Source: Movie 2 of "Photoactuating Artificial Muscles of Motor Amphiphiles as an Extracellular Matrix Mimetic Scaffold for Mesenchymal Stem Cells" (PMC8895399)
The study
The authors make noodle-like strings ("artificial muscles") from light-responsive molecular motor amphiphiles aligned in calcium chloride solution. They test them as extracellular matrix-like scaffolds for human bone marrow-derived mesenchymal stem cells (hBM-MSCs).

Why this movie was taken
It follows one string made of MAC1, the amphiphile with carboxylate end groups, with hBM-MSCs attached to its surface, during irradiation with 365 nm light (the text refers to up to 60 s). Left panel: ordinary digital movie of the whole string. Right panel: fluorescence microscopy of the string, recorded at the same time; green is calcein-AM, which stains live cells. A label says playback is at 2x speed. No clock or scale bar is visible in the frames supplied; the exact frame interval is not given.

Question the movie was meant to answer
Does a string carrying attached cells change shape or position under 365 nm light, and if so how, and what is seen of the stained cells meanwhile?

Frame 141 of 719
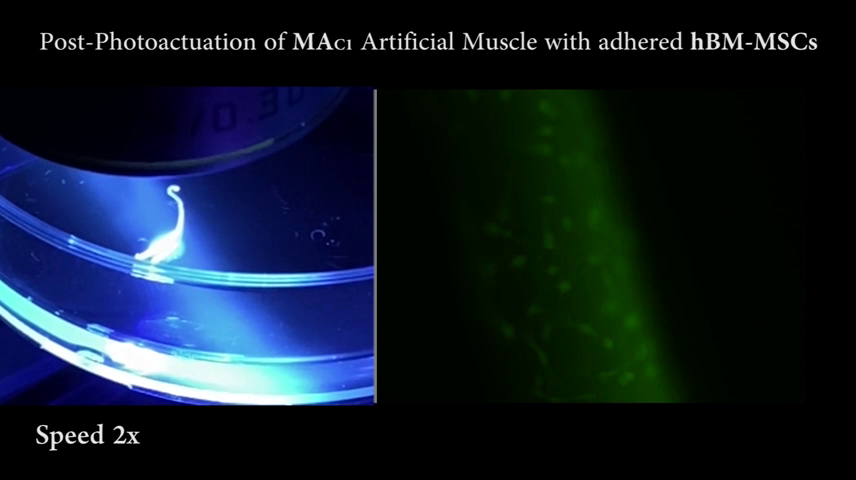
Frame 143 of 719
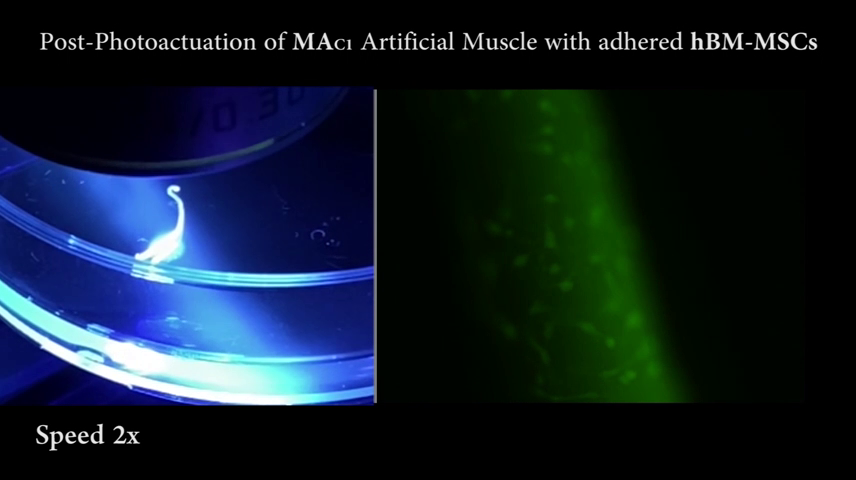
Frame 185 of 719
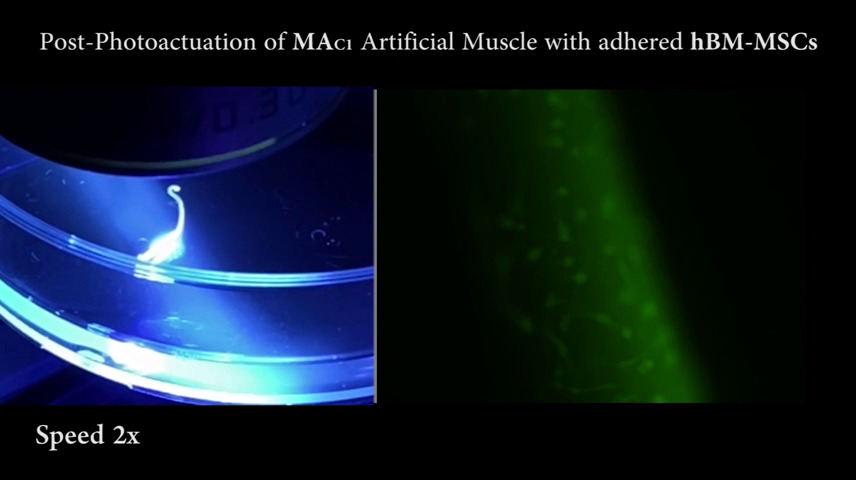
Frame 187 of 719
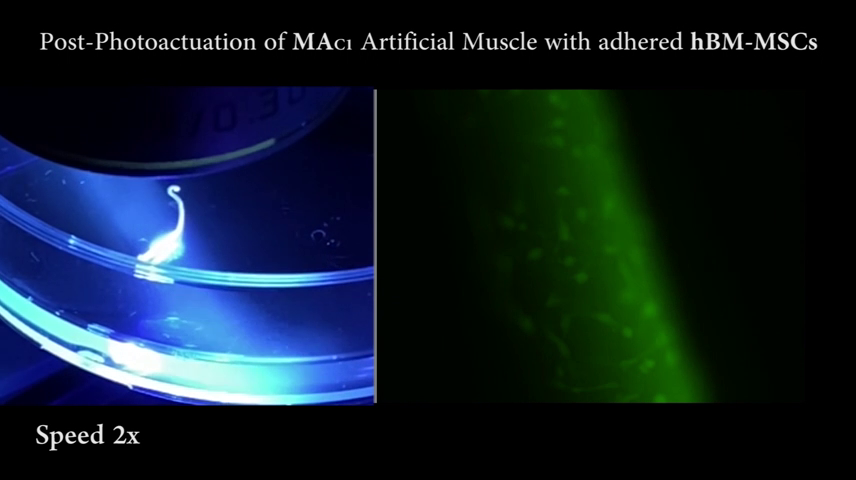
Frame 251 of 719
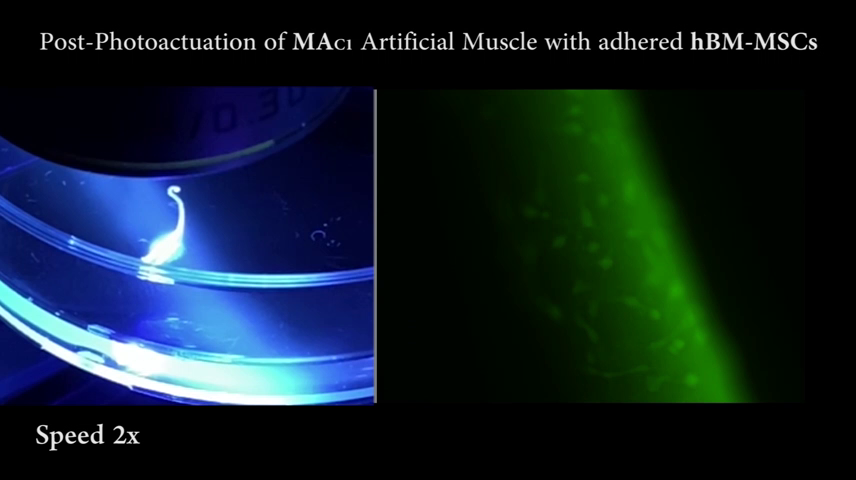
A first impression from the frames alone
Scaffold-side glow rises steadily during irradiation while cell signal does not rise in proportion. Seen: the band along the string's edge is dim at the start, clearly brighter by frames 247-297 and near saturation later, while cells keep only modest contrast above it. The earlier notes put the rise at about fourfold relative to the cells. A general gain change should scale cells and haze together. Inference: the MAC1 scaffold may become more emissive as motors isomerise, so the glow could be a built-in readout of conversion. Alternatives are lamp light entering the detection channel, leaked calcein bound to the scaffold, more out-of-focus cells, the string moving into a brighter part of the field, or auto-exposure. If the scaffold is the source, it also biases any live-stain reading on these strings.

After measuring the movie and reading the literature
Light-driven stem-cell scaffold glows brighter while being irradiated
In the two strings filmed, haze from the string brightens in the green live-cell channel while a UV lamp bends it, faster than the signal of the stained stem cells on it; why it brightens was not tested.

What could not be tested comes first: no cell-free string, emission spectrum, late lamp shutter or local lamp dose exists in these movies. What is seen below is measured; the cause is not.

The movie shows a cell-carrying string of light-responsive motor molecules bending under a 365 nm lamp. The first reader saw the string's edge brighten more than its stained cells. That holds in 16 of 16 tracked cells of this one MAC1 string and haze also brightens in the one MAP1 string. But it is two events.

The first is the lamp. Before frame 190 haze jumps within one or two kept frames while cell contrast moves little: x1.62 against x1.09 at frames 67-69, x0.75 against x0.90 at 117-119. The left panel shows the beam changing. In MAP1 edge haze is 7-8 with the lamp off, 51 at frame 109, 19 at frame 112 when the beam is displaced, and 57 at frame 115. Haze therefore depends on the lamp. Cells depend on it much less, though not by nothing.

The second is a slow rise under a near-constant lamp. In MAC1, frames 187-419, haze around 15 cells rises 1.63-fold while contrast stays at 0.98, which argues against gain or field position. In MAP1, frames 181-541, the edge shifts 6 pixels while haze near it goes from 78 to 168 before the display ceiling. A single checked MAP1 cell lost contrast, 28 to 20.

The best reading is lamp-excited scaffold emission that grows with dose. The authors state strong background fluorescence of these strings, and absorption near 365 nm falls on conversion. Isomer, packing change and photoproduct remain open; so do tilt into the beam, chiefly in MAC1, and scattered lamp light.

Figures 9b and S8b print the brightening; the passages read do not mention it. The nearest paper opened, on a related switch string, measured emission moving from 409 nm towards 526 nm with 365 nm light and ageing. What is left as new is the motor strings, the attached cells and the rise during irradiation: a new case of a known kind.

The practical point is modest: in these two movies, live-stain contrast is read over a growing background. A cell-free string at fixed exposure, with the lamp shuttered at intervals and its spectrum taken, would decide the cause.

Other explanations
- Camera gain or auto-exposure alone: about 3%. It would scale cells and haze together; 16 of 16 MAC1 cells do not behave so.
- Brighter part of the microscope field: about 5%. MAC1 cell contrast is a built-in check and stays near 1.0; the MAP1 edge is nearly still while haze doubles.
- More lamp light on the imaged face through movement or tilt: about 20% as main cause of the slow rise. Possible in MAC1, where cells move 62-84 px across and 38-59 px up between frames 187 and 375. Weaker for MAP1, frames 181-541, though its edge moved 23 px in frames 121-181. Irradiance at the spot was never measured.
- Scattered lamp light through the filter: about 12%. It would show the same lamp dependence, and the sister molecule scatters more after irradiation. Against it: stated strong scaffold fluorescence.
- Calcein leaking onto the scaffold: about 5%. Haze follows the lamp within one or two kept frames; MAC1 cells lose no contrast. The one MAP1 cell does lose contrast, which by itself would fit leakage, bleaching or defocus.
- More out-of-focus cells: about 2%; the haze is smooth and switches with the lamp.
- Irreversible fluorescent photoproduct: about 20%. Known for another overcrowded alkene; not separable from isomerisation here.
- Growth of a microscope-excited component: not separable after frame 190. Against an early one: MAP1 haze at frame 112 (19) equals that at frames 4-31 (19).

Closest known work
- Nearest: PMC12022091 (opened; Nat Commun 2025, 'SA' overcrowded-alkene switch string). Same: Ca2+ string, 365 nm, bending, changing emission. Its 409 nm peak falls on 2 min irradiation and a 526 nm peak becomes more obvious, described through later dark ageing; attributed to disassembly and reassembly. In solution the peak shifts 412 to 486 nm. Left as new: motor (not switch) strings, with cells, brightening in a green live-cell channel within the irradiation itself. Spectra there, broadband movie here, so it is not shown that the two are the same process.
- PMC8895399 (source, opened): strong scaffold background, not its rise.
- PMC13569967 (opened): an overcrowded alkene photocyclises to a phenanthrene emitting at 438/465 nm; different molecule, 6 h in acetone.
- PMC11596714 (not opened, abstract only): thioxanthene/xanthene enes fluoresce blue to green in solids.
- Shan et al., Aggregate 2024 (title seen in PMC12022091's references): searched, not found, not read; it may narrow the novelty further.

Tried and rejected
- Whole-panel mean: rejected, it peaks near frame 300 and falls as the string leaves the field.
- Fourfold rise as one process: rejected; it mixes lamp switching with a slow 1.6-fold rise.
- Exact panel pairing in MAC1: rejected. Left-panel changes best match the right panel 8 frames later (r=0.86), with weaker repeats at other lags (0.59, 0.53), so the offset itself is uncertain.
- Automatic cell tracks in MAP1: 31 tracks, many locked onto the bright edge; dropped. One hand-checked cell was kept, for frames 106-781 only, since its automatic pick at frames 1 and 61 is another cell.
- A cleanly depth-ordered time constant in MAP1: 56 to 108 s from 20 to 100 px inside the edge, but 76 s at 10 px and 67 s at 120 px break the order (seconds assume 30 fps). Not used as evidence.
- Left-panel halo and saturated string area in MAP1: halo R 58 to 89, frames 118-541, but 65 by frame 841. Overexposed and moving; not relied on.

